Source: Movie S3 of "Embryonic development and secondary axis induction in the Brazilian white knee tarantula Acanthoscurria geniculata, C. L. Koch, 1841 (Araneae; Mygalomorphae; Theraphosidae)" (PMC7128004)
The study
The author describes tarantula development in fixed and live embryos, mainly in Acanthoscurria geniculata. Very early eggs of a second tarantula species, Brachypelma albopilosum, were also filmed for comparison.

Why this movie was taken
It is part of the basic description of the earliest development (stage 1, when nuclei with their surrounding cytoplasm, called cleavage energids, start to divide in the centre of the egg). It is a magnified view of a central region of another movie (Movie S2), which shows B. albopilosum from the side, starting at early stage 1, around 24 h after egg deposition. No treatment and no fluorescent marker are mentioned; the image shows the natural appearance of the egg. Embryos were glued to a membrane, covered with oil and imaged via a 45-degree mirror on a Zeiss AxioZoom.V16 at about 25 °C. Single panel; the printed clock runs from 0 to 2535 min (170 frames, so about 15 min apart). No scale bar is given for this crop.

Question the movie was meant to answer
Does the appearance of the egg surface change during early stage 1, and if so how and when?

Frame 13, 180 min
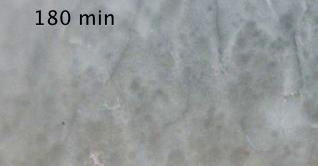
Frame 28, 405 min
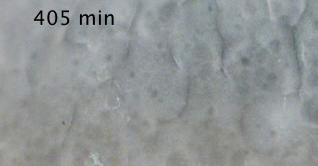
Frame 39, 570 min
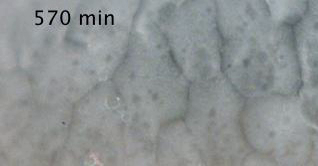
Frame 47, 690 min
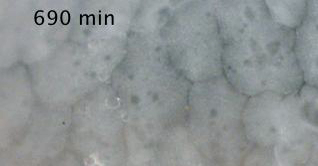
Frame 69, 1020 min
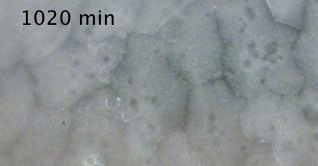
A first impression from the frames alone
Furrows link abruptly into a polygonal network in a burst that appears to sweep the egg. Seen: isolated open furrows at 420-495 min become a connected network with three-way junctions by 570-645 min, after hours of slow creasing. My notes on the wider film record the peak of change moving from one flank upward. Inference: this looks like a travelling cortical contraction or maturation signal in an egg whose surface has no recognisable energid. In spiders generally, fields are known to unite with arriving nuclei later, but a wave setting up the fields is not in the background. Passive wrinkling or a spreading change in yolk packing remain possible.

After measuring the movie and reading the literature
Surface-remodelling fronts cross early tarantula eggs
In all three early tarantula eggs that could be examined, a slow front of surface remodelling crossed the egg before any nuclei could be seen at the surface, and a weaker burst of change followed many hours later; only one egg showed the same route being reused.

No movie here shows nuclei, actin or calcium, and no unfertilised egg was filmed, so the cause of what follows is untested.

A tarantula egg spends its first days with nuclei dividing deep in the yolk while the surface becomes divided into polygonal fields. The first reader noticed creases joining into a mosaic rather abruptly and suspected a sweep.

The burst is real. In S3, change between frames is lowest around 420 min, peaks at 570-645 min and subsides by 700 min without a matching jump in position or brightness. The joining I confirm only by eye; my automatic furrow count failed.

The sweep is real in 3 of 3 eggs. In S2, the egg from which S3 was cropped peaks at the bottom at 450 min and at the top at 645 min, about 9 um per minute in projection. Its neighbour, in the same frames, peaks later and in another order: both poles first, middle and left flank last. In S4 a third egg peaks first at the upper-right rim and last on the left. Refocusing or a room-wide event cannot easily do that. The surface stays changed afterwards.

All three eggs later show at least one weaker pulse, but its direction is clear in only two. In the left S2 egg the second pulse has no spatial order and is partly mixed with a stage shift. One egg, S4, reused its route over three pulses (rho 0.88, 0.55, 0.62), though it is a damaged egg and its third pulse does not beat control windows on the neighbour test. All pulses precede visible surface energids.

The right S2 egg already had a joined upper network before the front arrived. The front therefore remodels and sharpens fields; it is not always what links them.

Waves tied to the cell cycle are known in amphibian and starfish eggs. Hidden cleavage cycles could pace the tarantula cortex, but S2 lacks a third pulse from 2300 to 2900 min, S4 intervals lengthen, two A. geniculata eggs show nothing clear, and the motion field does not prove contraction. Settling likely explains the first five hours; yolk sorting remains possible.

The source paper says fields appear several hours after laying; I found no wave in the passages read or in Fig. 2, nor in other spider papers opened. Fig. S3 and older German embryology, including Holm's, were unavailable and might contain it.

The decisive test is to film nuclei with actin or calcium in fertilised and unfertilised eggs.

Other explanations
1. Focus, stage or lighting artefact: 0.03 for the first front. Stage shifts occur (about 1200, 1570, 2985 min) but hit both eggs and all rows at once. For the left egg's second pulse, the bottom rows are contaminated by the 1570 shift.
2. Room temperature or another outside trigger as sole cause: 0.05. Two adjacent eggs peak about 135 min apart, and their second pulses about 240 min apart, in different orders.
3. Passive wrinkling, water loss or settling after mounting: 0.12. Likely explains the decaying change in the first 300 min. Does not readily explain S4's return along one route.
4. Gravity sorting of yolk: 0.12. For: left S2 runs bottom to top as the transparent cap becomes distinct. Against: right S2 starts at both poles, S4 runs sideways.
5. One-off maturation wave: 0.1. Against: later ordered fronts in 2 of 3 eggs. The left S2 egg, taken alone, would fit it.
6. Energids nearing the surface locally: 0.15, overlapping the best explanation; deep energids would be invisible.
7. A fixed spatial bias (wounds, visibility) producing S4's repeated order: 0.1. S4 is a damaged egg; correlating off-peak S4 windows with pulses was not done.

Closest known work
Nearest opened: PMC5636809 (keyword passages), starfish oocyte surface contraction wave, 42 um/min, guided by a cdk1-cyclinB gradient; its introduction cites waves tied to cell-cycle transitions in amphibian eggs and similar behaviour in many animals. Same: a front crossing a large egg. Differs: minutes not hours, mechanism known, no cortical fields. Left as new: the front, its order and its later pulses in a spider egg.
PMC7128004 (source, passages read): same eggs; field formation reported, no wave found.
PMC3141654 (opened at keyword passages): Cupiennius; early cleavages assumed synchronous inside the yolk, energids reach the surface later; no wave found.
PMC9574639 (opened at keyword passages): chelicerate review; nuclei unite with cortical cytoplasm; no wave of this kind.
PMC7082966 (opened at keyword passages): nothing relevant returned.
Abstracts only: PMC3813724, Drosophila mitotic wavefronts; PMC10645513, cortex-driven flows; PMC7314552 and PMC7755385, nuclei as mitotic pacemakers in frog extract; PMC4982120, germ-disc formation.

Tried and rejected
Ridge/skeleton furrow count in S3: failed, traces yolk texture. Single-plane fits for the right egg's first pulse (R2 0.21), right second (0.38) and left second (0.09): too poor to give a speed. Third S2 pulse at 2300-2900 min with a long lag: none, though the same measure shows pulses 1 and 2. Pre-arrival front in S1: nothing clear. Flow divergence as proof of contraction: patchy. Neighbour-order test for S4 pulse 3: 0.34, no better than an off-peak window overlapping pulse 1 (0.33) and little above others (0.20). S4 and S2 windows were chosen after seeing the kymographs. The route of first and second pulses was not directly correlated within the S2 eggs.

